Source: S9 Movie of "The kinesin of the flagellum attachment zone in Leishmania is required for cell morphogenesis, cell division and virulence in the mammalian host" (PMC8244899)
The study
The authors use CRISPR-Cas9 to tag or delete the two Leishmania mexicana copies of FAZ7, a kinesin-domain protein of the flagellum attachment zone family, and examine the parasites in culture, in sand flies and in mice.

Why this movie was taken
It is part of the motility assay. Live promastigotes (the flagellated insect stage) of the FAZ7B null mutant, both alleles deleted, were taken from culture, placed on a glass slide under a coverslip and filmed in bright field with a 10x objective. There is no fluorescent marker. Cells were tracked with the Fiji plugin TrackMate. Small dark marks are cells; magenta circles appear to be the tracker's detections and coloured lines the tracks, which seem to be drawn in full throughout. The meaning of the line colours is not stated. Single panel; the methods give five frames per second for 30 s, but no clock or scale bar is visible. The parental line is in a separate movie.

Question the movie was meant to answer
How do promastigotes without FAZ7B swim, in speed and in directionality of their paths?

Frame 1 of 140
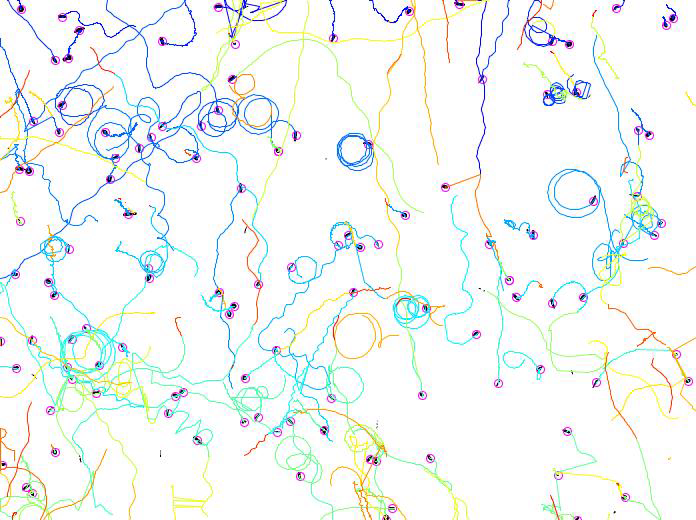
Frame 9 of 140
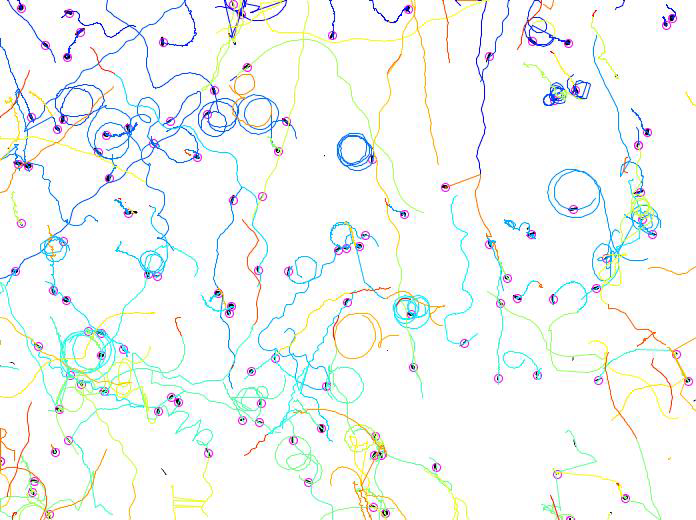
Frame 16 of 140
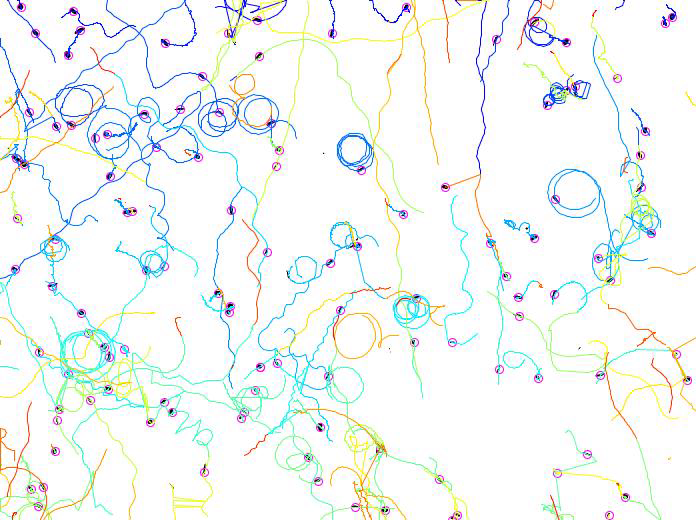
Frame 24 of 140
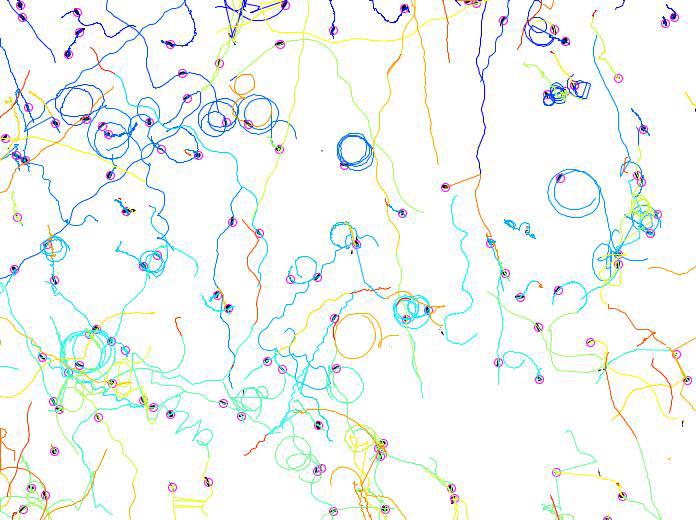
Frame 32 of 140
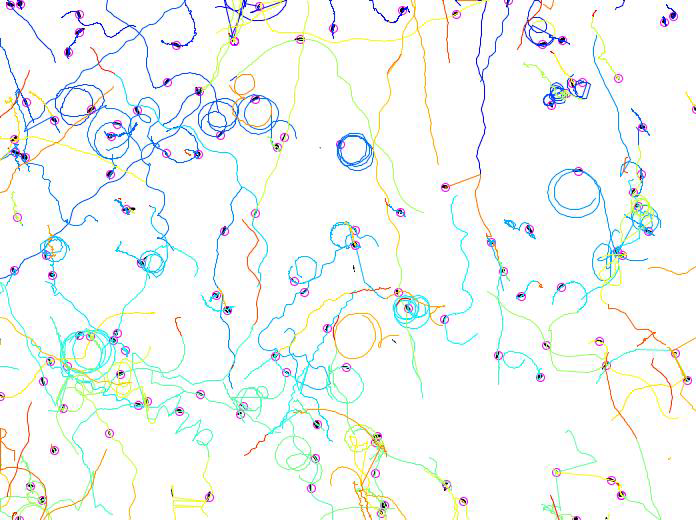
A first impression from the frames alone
A steady circler unwinds gradually at almost constant speed and then swims straight. The cell keeps one turning sense for about two laps while its circle widens by about a third, leaves the ring near frame 107 and runs nearly straight to about frame 121, with path speed almost unchanged. Steering and thrust are therefore separable, and the bias is not a rigid permanent deformation. Slow relaxation followed by release is not what an abrupt beat switch predicts. The cause, a relaxing beat bend or departure from the glass, is inferred.

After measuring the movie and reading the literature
A circling parasite leaves its ring, swims straight
One of ten tracked circling Leishmania cells lacking FAZ7B swam just under two laps of a ring that became about a fifth wider, slowed briefly, then lost most of its bend within about a dozen frames and swam straight for a short stretch; changing ring size is common among the other circlers, but this direct exit was seen only once and its cause is untested.

Promastigotes swim by beating one flagellum, and a small imbalance in beat or shape bends the path. The claim was that one cell without FAZ7B slowly unwound its circle at constant speed and was then released into straight swimming.

What could not be tested comes first. Beat, roll and height are invisible here, and a fair comparison with parental cells failed: only one parental circler was tracked, for two frames after its ring, although others are visible.

The event is real in one cell. It goes round 1.8 times in one sense and leaves, with no neighbour until about frame 123. The ring widens by 21%, not a third (20.6 to 25.0 px). This exceeds tracking noise but is uneven, with no decline in curvature after about frame 55. Most of the straightening happens between about frames 96 and 108. Speed is 2.72 px/frame on both laps, falls about 20% at frames 97-104 and then reaches 3.05 px/frame. This is a fluctuating circle with a fairly quick exit and a brief slowing, not slow relaxation at constant speed. The straight leg is 46 px, about one ring diameter.

How special is it? Of ten tracked mutant circlers, one exits straight; only five were followed long enough to judge. So the exit is not shown to be common. Changing radius is: another cell ranges between 15 and 30 px without leaving, one widens 46% between halves and then slows and curves again, and four get tighter. Widening therefore does not predict release. In the parental film one cell spirals outward and another ends a wide arc with a near stop before a straight run.

The best reading, at about 60%, is fluctuating path curvature. Wheeler (PMC5308837) showed that L. mexicana promastigotes follow curved paths without rolling and argued that small asymmetries and noise give circles; 3-D tracking describes meandering helices (PMC8238501). The rarity of the exit and the coincident slowing count against pure noise and leave room for a discrete trigger. Leaving the glass is plausible, since simulations find no stable boundary swimming (PMC6333917); so is a roll, which redirects circling mouse sperm (PMC4354980).

That the bias was not permanent in this cell is reasonable but unproven, because a fixed shape tilted in 3-D could look the same. Separate control of steering and thrust is not shown. The paper gives only average speed and directionality. What is new is one unreported example of a known kind of swimming, with no tested link to FAZ7B.

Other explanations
Causes (a) and (b) may be the trigger within the main explanation, so percentages overlap.
(a) Departure from the glass or tilt of a 3-D path, about 30%. FOR: simulated L. mexicana show no stable boundary swimming, only collision or deflection (PMC6333917); dark-pixel count falls to 3.2 at the exit from 7.2. AGAINST: the count also falls to 5.3 mid-ring and returns to 7.2 on the straight leg, and overlay lines affect it; no depth readout.
(b) A discrete roll or short beat event at frames 96-104, about 30%. FOR: 20% slowing just as curvature falls; rarity (1 of 10); mouse sperm turn abruptly when they roll (PMC4354980). AGAINST: no sharp turn or reversal; 5 fps cannot show beats.
(c) Slow relaxation then release of a beat bend (the first reader's), about 10%. FOR: lap two is wider. AGAINST: no decline in curvature after about frame 55; of the circlers, cell 28 widens more (+46%) and does not exit straight.
(d) Identity swap at the exit, under 3%: continuous cell with no neighbour; possible only after about frame 123.
(e) FAZ7B-specific effect, under 5% and untested: parental cells also circle, and the paper finds similar directionality. Against dismissing it: no fair parental count was obtained.

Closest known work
Nearest, opened: PMC5308837 (passages read). Same: L. mexicana promastigotes at 5 Hz follow curved paths without rolling; small asymmetry and time-dependent curvature noise are argued to give circular paths. Left as new: one measured ring exit with lap radii and speed, not described in the passages I read.
PMC8238501 (passages read): wild-type procyclic promastigotes in 3-D swim meandering helices about a gently curving axis, attributed to shape asymmetry. Differs: bulk, no loop-to-straight exit in what I read.
PMC6333917 (passages read): simulation predicts no stable boundary swimming. Differs: not about planar circling exits.
PMC4354980 (passages read): mouse sperm circle through beat asymmetry; sparse rolls abruptly change course. Differs: another organism, abrupt reversal.
PMC6615630 and PMC6442623 (passages read): Leishmania mutants and the FAZ5 null by population speed and directionality.
Abstracts only: PMC7595685, symmetric forward beat and asymmetric reverse beat; PMC5680276 and PMC8249298, asymmetric beats curve sperm paths.

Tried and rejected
First strict linker lost the ring cell; replaced by a seeded tracker and a looser linker. Guided tracking of the parental multi-lap ring near x 280, y 130 ran off in a straight line with zero response; those numbers are discarded, and that ring is known by eye only. Circler counts, 9 mutant vs 4 parental and 10 vs 1, are not a valid comparison because the linker misses visible parental circlers. Darkness as depth proxy: inconclusive. Looking for a second straight exit among mutant circlers: none found, which goes against calling the exit common.

